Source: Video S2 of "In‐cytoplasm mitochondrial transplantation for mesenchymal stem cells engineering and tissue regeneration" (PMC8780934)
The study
The authors isolate mitochondria from human adipose-derived mesenchymal stem cells (ADSCs) of a 40-year-old donor, add them to cultured ADSCs from a 74-year-old donor, and test what this does to the recipient cells.

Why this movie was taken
It is one of a dose series (none, low, moderate, high) filmed live by high-content imaging. This is the low dose, 1.85 µg/ml on the title card (doses are given per 10,000 recipient cells). Recipient cells were kept in serum-free medium for 2 h before the mitochondria were added. Green: MitoTracker Green FM, the recipient cells' own mitochondria. Red: MitoTracker Red CMXRos, the added donor mitochondria, stained before isolation. Blue: Hoechst, recipient nuclei. 20x objective, 37°C; the methods give one image every 15 min for 12 h. The file opens with a title card; a later label reads "Merged chanel (Red + Green)". Whether single channels are also shown separately is unsure. No clock or scale bar is visible in the frames checked.

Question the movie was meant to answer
At this dose, where is the red signal relative to the recipient cells, and do the red and green signals change over time?

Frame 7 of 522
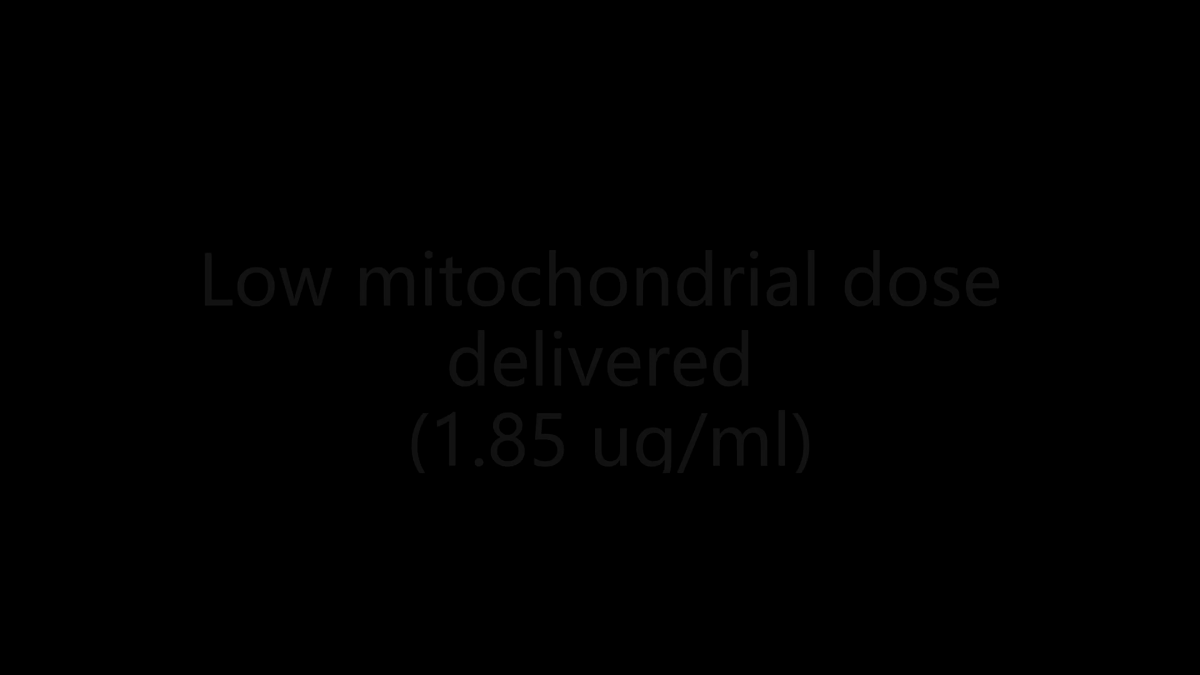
The system is a culture of adipose-derived mesenchymal stem cells from a 74-year-old donor, given mitochondria isolated from a 40-year-old's cells. ADSCs are flat, spread, adherent cells, and their mitochondria normally form a network around the nucleus that reaches into the cell extensions, moving along microtubules and constantly fusing and dividing. In other cell types, isolated mitochondria stick to the plasma membrane and are taken in largely by macropinocytosis or other endocytosis. They may then escape into the cytoplasm or be sent to lysosomes. Two hours without serum probably shifts the recipients' metabolism and may alter uptake.

MitoTracker Green marks the recipients' own mitochondria, Hoechst their nuclei, and MitoTracker Red CMXRos the donor organelles. CMXRos loads according to membrane potential and then binds protein thiols, so its later signal reports where the dye is, not whether the organelle still respires. Some dye could also leak into host mitochondria, and at 20x, overlap with a cell cannot by itself separate surface binding from uptake, or show fusion.

No cells are visible yet: the frame holds only the title card giving the low dose, 1.85 µg/ml. Recipient condition, donor attachment and any uptake are therefore still unknown. With so few organelles supplied, I would guess contacts will be sparse and uneven between cells.

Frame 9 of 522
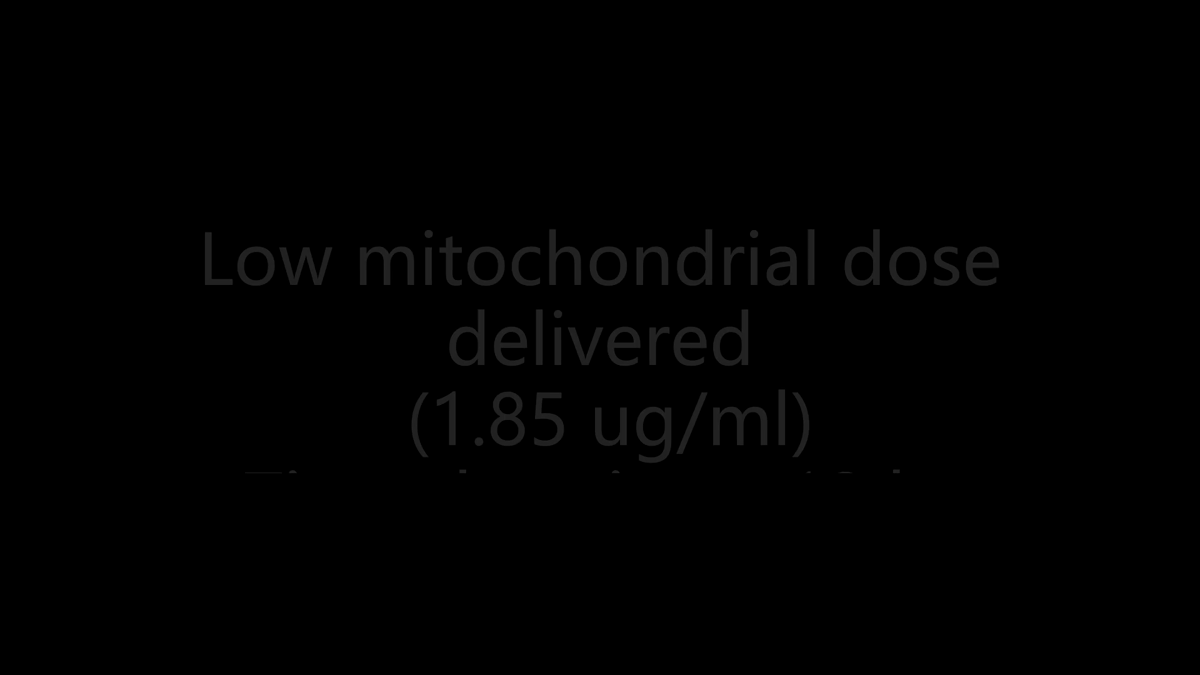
The recipient ADSCs and the donor mitochondria are still out of view, so this interval says nothing about how either is behaving. Only the title card is on screen, its text brightening and scrolling to show the full 1.85 µg/ml dose and the top edge of another line, too cut off to read with confidence. No biological time has been recorded here, and attachment, uptake and the state of the recipients' own mitochondrial network remain open.

When the cells appear, the first view will matter most. Donor CMXRos signal already lying on cells would mean contact happened before or soon after filming began, whereas signal building up on them later would fit gradual settling and capture from the medium.

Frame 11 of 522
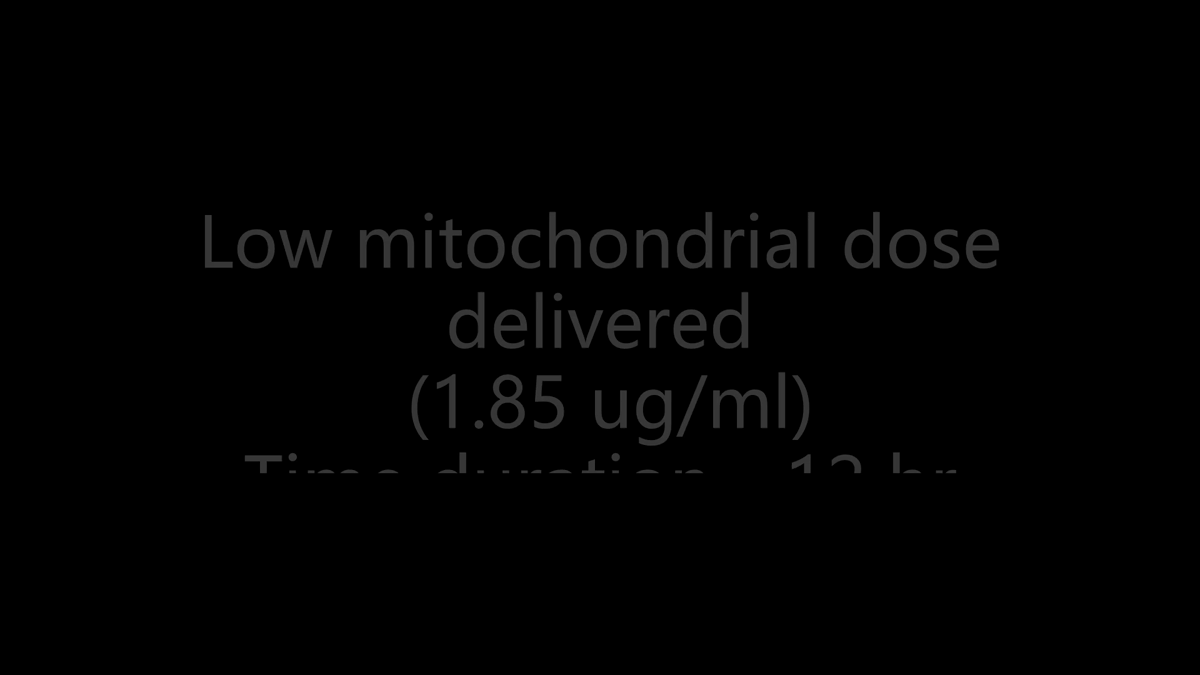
The recipient ADSCs and donor mitochondria are still not in view, so nothing about attachment, uptake or the host network can be read yet. The cut-off line on the title card is now legible enough to read as "Time duration" with what looks like 12 hr, which agrees with the methods.

That duration matters for what the culture could show. In other cell types, isolated mitochondria are taken up within minutes to hours, and lysosomal breakdown of swallowed cargo also runs over hours, so 12 h could cover both capture and later fate. Images 15 min apart would follow where donor CMXRos signal accumulates or fades, but would miss single fusion and fission events, which take seconds to minutes. A late loss of signal would also be ambiguous, since organelle degradation, dye loss and bleaching could each cause it.

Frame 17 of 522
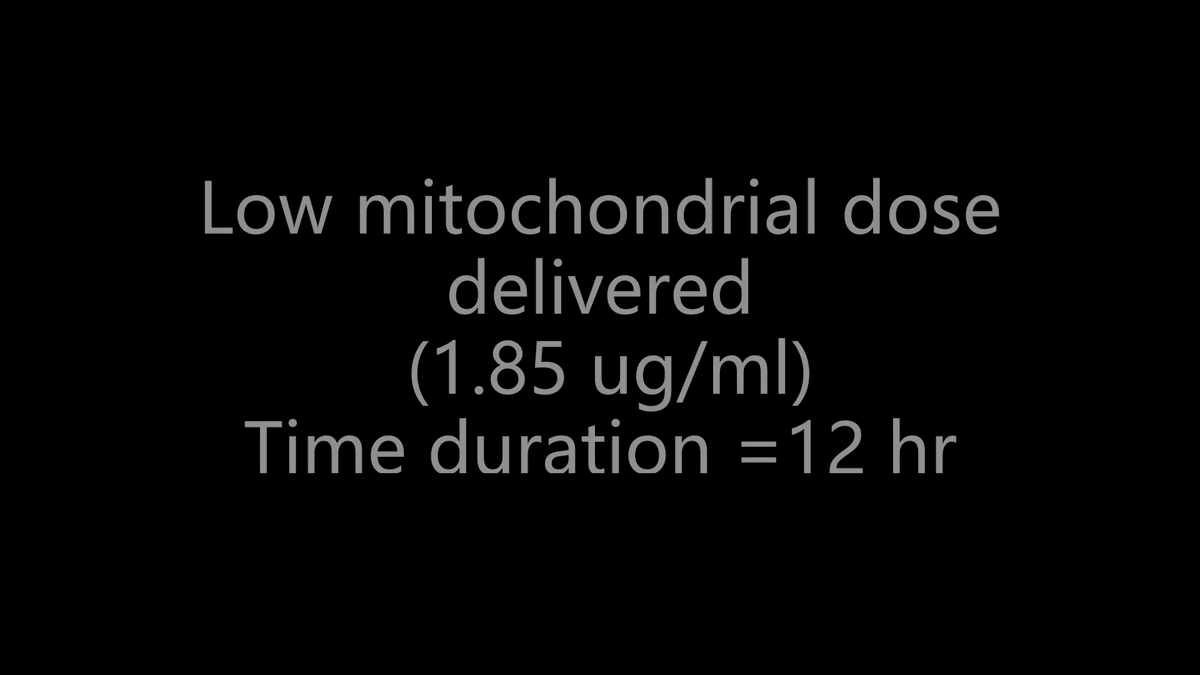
The recipient ADSCs and donor mitochondria are still out of view, so the system has shown no behaviour over this interval. The title card now clearly reads "Time duration =12 hr", confirming the tentative reading in the last note.

Twelve hours at one image per 15 min gives only about 49 time points, far fewer than the 522 frames in the file. Images are therefore probably held, blended or shown in more than one sequence, so frame number cannot be used directly as biological time.

Cultured mesenchymal stem cells commonly crawl and reshape over hours, which offers a useful test once they appear. Donor CMXRos signal that travels with a moving cell would show stable association with it, whereas signal left behind would suggest loose organelles or debris on the substrate. Co-movement alone would still not separate surface attachment from uptake.

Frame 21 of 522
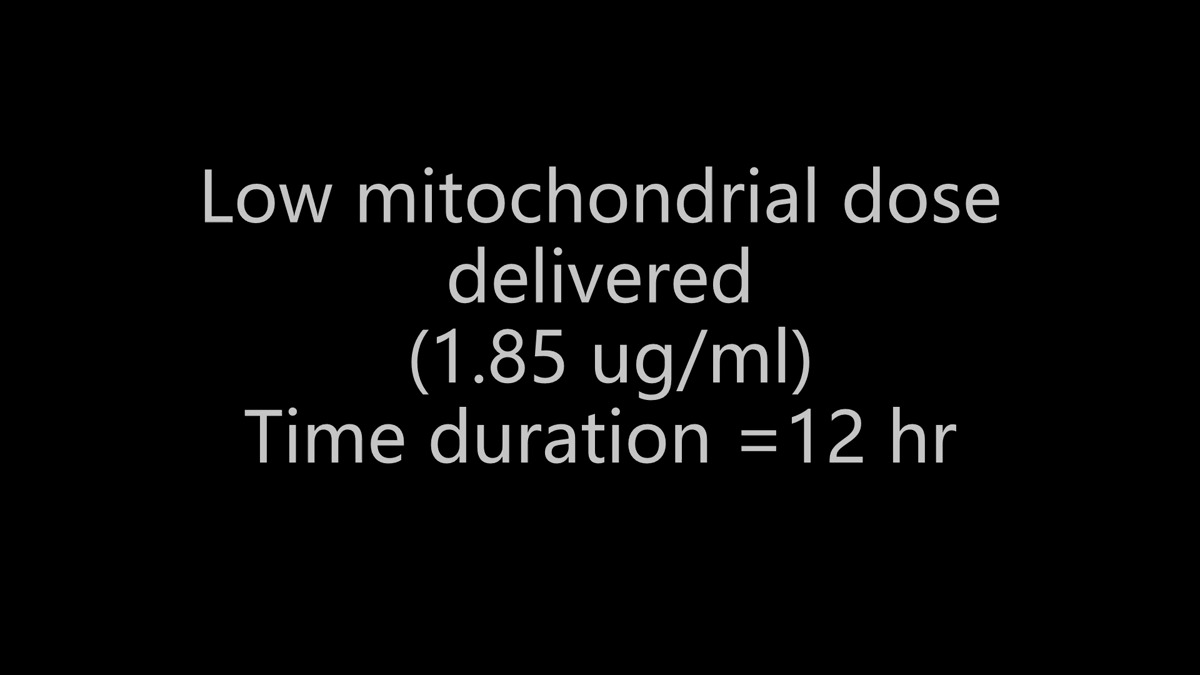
The recipient ADSCs and donor mitochondria are still out of view, so no attachment, uptake or change in the host network can be reported. The title card is still brightening, with the same low dose and 12 h duration, and no biological time passes.

One point matters for reading the host signal later. MitoTracker Green is often used as a guide to mitochondrial mass because it depends less on membrane potential than many mitochondrial dyes, though not wholly independent of it. If the recipients' signal dims over the 12 h, that would not by itself mean they are losing mitochondria, because dye loss, bleaching or a fall in potential could do the same. A change in where the signal lies, such as the network drawing in around the nucleus, would be stronger evidence of a cellular response.

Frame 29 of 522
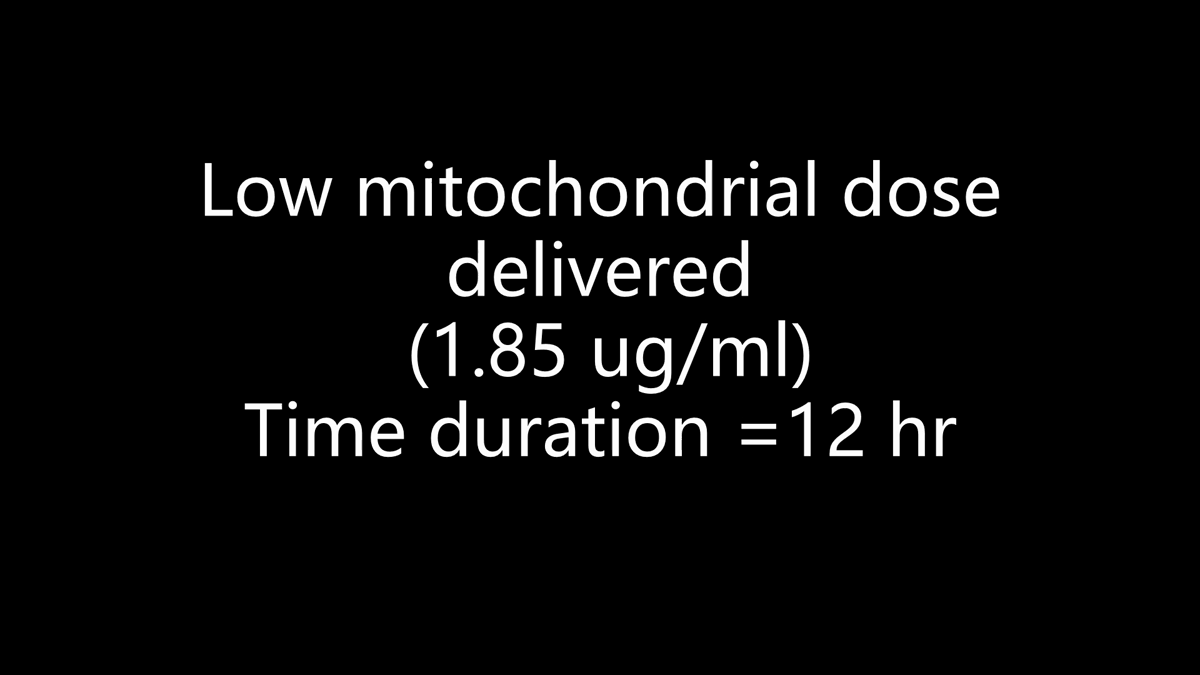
The recipient ADSCs and donor mitochondria are still out of view, so this interval gives no evidence of attachment, uptake or a host response. The title card reaches almost full brightness, its dose and duration unchanged.

The stated dose also does not tell us how many working organelles reach the cells. It is a mass concentration, probably of mitochondrial protein, so it could count damaged organelles and fragments along with intact ones. Culture medium typically holds millimolar calcium, far above the level in cytosol, and in other work such calcium can swell or depolarise isolated mitochondria. Because CMXRos was loaded before isolation and can stay bound after potential is lost, donor signal on a cell could come from a damaged organelle as well as a healthy one.

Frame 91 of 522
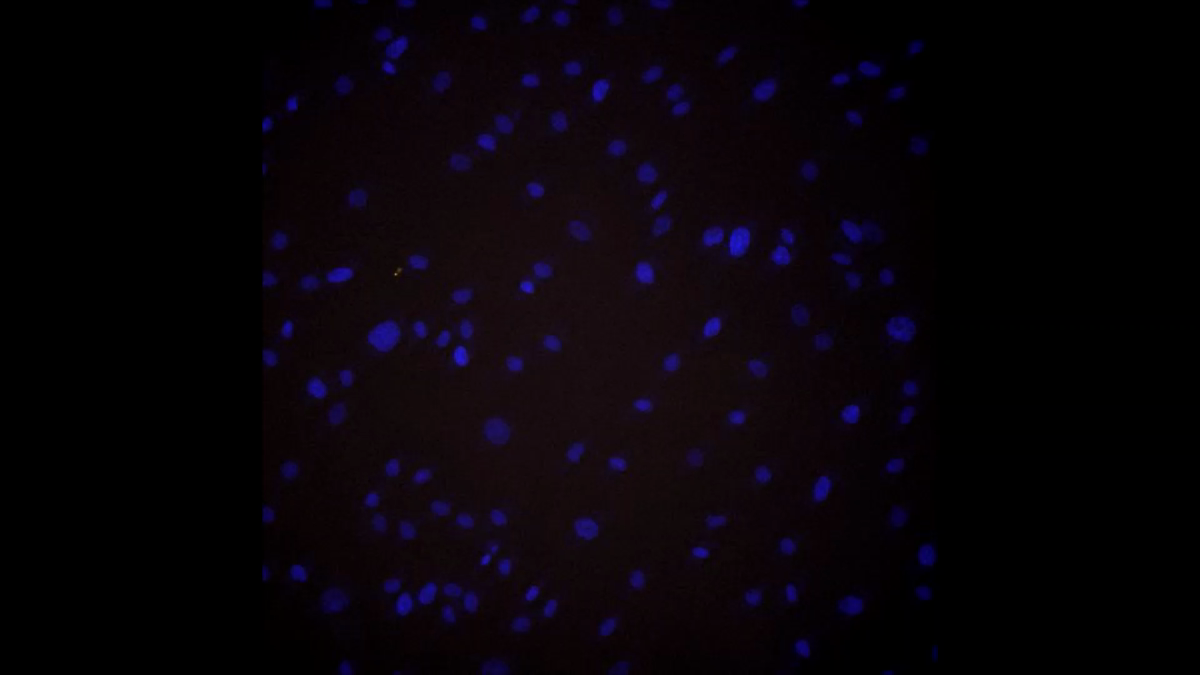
The recipient ADSCs are now in view as a spread, sub-confluent culture, but neither their own mitochondrial network nor a population of donor mitochondria can be made out. Hoechst shows between 110 and 120 nuclei, mostly smooth ovals and well separated, as expected of flat adherent cells. A few have more than twice the usual area, which could mean polyploidy or the nuclear enlargement reported in senescent MSCs; this stain cannot tell which. In the crowded lower group, two very small, bright nuclear bodies lie close together and could be a late division or a dying cell.

The only distinct mitochondrial-dye signal is a tiny double speck beside one nucleus. It could be a donor clump, autofluorescent debris, or donor material on a cell; with no cell outline, it shows neither uptake nor fusion. Its yellowish tint is shared by the cell-free background, so it is probably how this channel is displayed and not evidence of host dye. Sparse contact fits the low dose, but with just one view of the cells, no change over time can be judged yet.

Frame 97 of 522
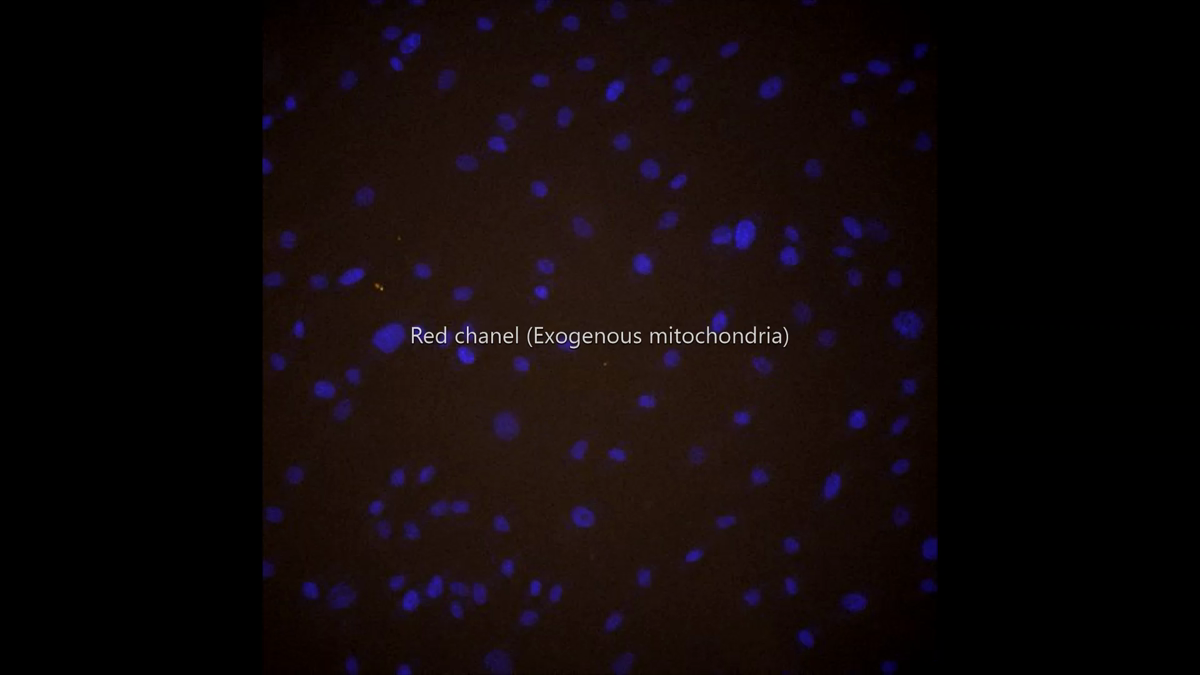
The recipient ADSCs are alive and motile: after a held image, the next time point shows nuclei displaced by unequal amounts and some turned, beyond a small shift shared by the whole field. The typical nucleus moves about a fifth of its own length. This fits crawling and reshaping of adherent cells, probably over about half an hour, since this sequence holds 24 distinct images for the stated 12 h. The two small, bright nuclear bodies are gone, which favours a dying or rounded cell that detached over a division leaving two attached daughters.

The new label, "Red chanel (Exogenous mitochondria)", explains why no host network is seen: MitoTracker Green is not displayed here.

The double CMXRos-positive speck has moved away from the nucleus it lay beside, against the shared shift, and now sits nearer an elongated nucleus. A loose clump drifting in the medium, one riding a cell's surface, or one carried inside a thin extension could all do this. Two fainter specks have become visible, but the background has brightened everywhere, including between nuclei, so they may simply be better displayed. Donor contact still looks sparse, with no uptake shown.

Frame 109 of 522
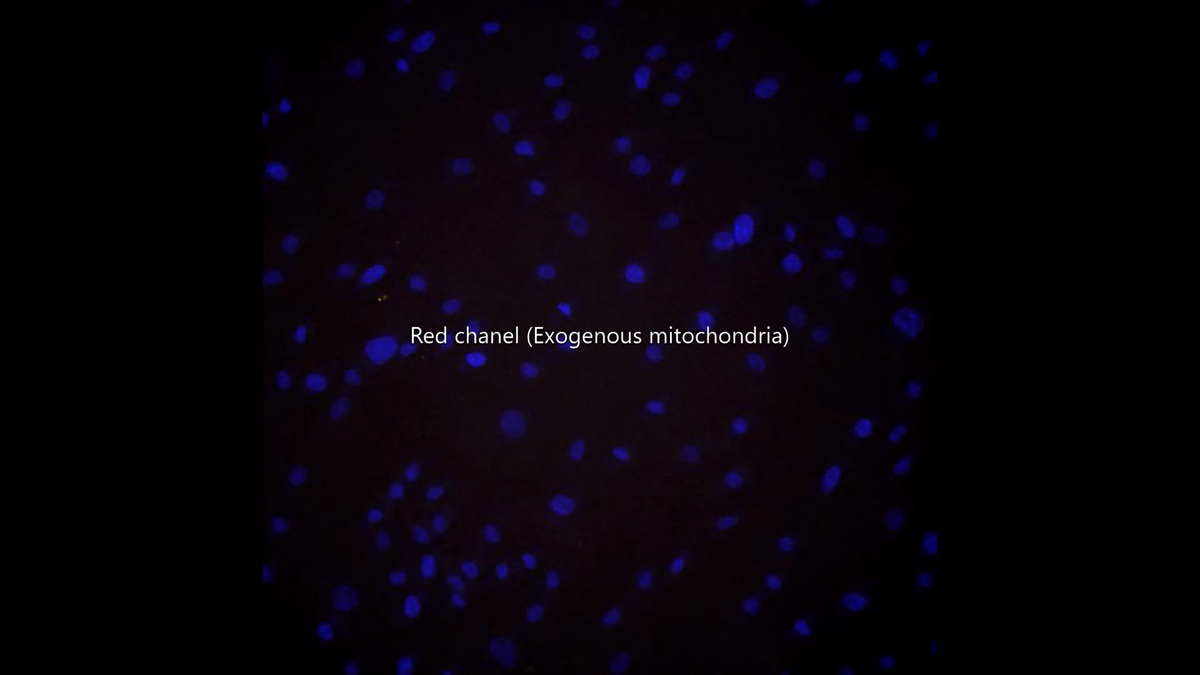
The recipient ADSCs keep crawling, and their unequal movements suggest that the main donor clump is not fixed to the nearest moving cell. The elongated nucleus beside it advances well past its earlier position, while the CMXRos-positive clump stays roughly in place across that path, shifting much less and in another direction. It could be stuck to the substrate or belong to another cell, perhaps the one with the large nucleus nearby, whose nucleus shifts similarly along one axis. Attachment to a trailing extension of the passing cell also remains possible.

One fainter speck persists and others come and go, as loosely held or floating material might, although dimming of the whole display could hide some. No build-up of donor signal on the cells is evident.

A small bright nucleus lengthens and travels, and a crowded group of nuclei rearranges. Small size and strong Hoechst signal therefore do not by themselves mark a dying cell here; this nucleus probably belongs to a living, migrating cell.

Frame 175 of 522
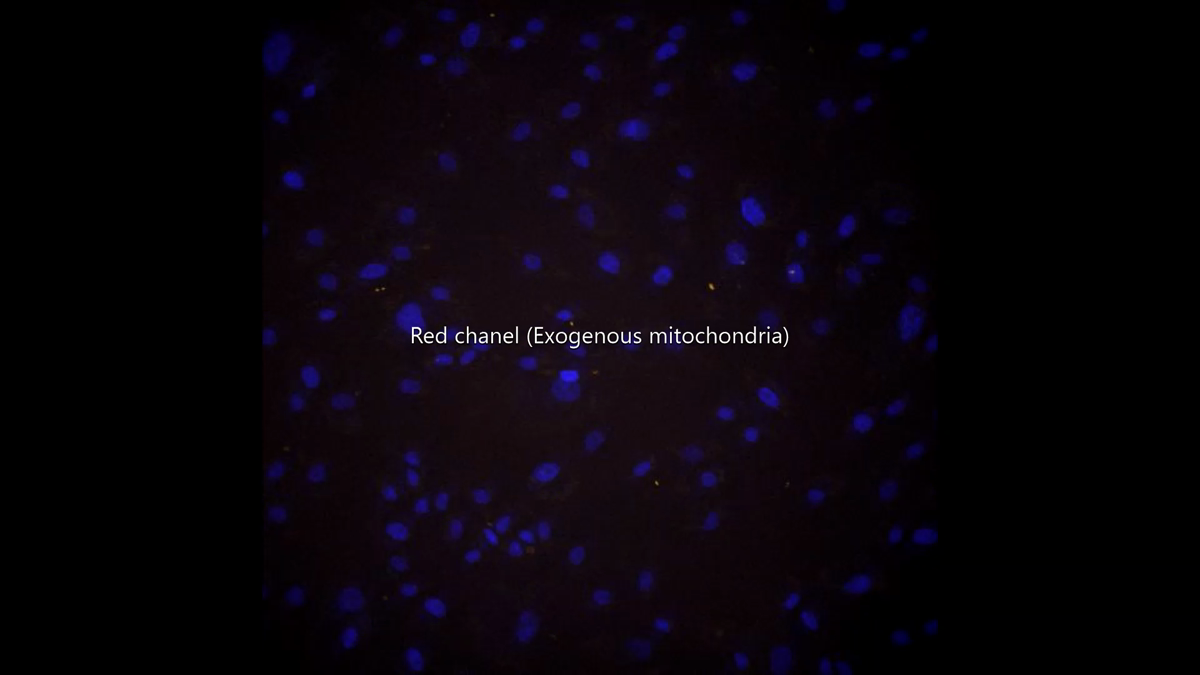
Donor material is now collecting at more sites among the crawling recipients. Bright CMXRos-positive specks rise from one or two to about seven, mostly in the second half of the interval, and several persist beside particular nuclei. The background was brighter earlier, when fewer specks showed, so display gain alone does not explain the rise, although a focus shift could contribute. Organelles probably settle from the medium and stick, or small pieces gather into visible clumps; endosomes carrying cargo toward the nucleus would look similar. Other specks come and go, including one briefly over a large pale nucleus and a large clump in a gap, so overlap need not mean stable capture. Most cells still carry no distinct donor speck, as expected at low dose, but a very faint CMXRos haze begins to show around some nuclei.

The original double clump stays within about two nuclear lengths of the elongated nucleus, while the nucleus to its right comes up against it and draws back. Association with the elongated cell is plausible, but so is attachment to the substrate between the cells.

A bright nucleus travels until it overlaps a large pale one, probably as one cell crawls over or under another. Cell fusion is not shown.

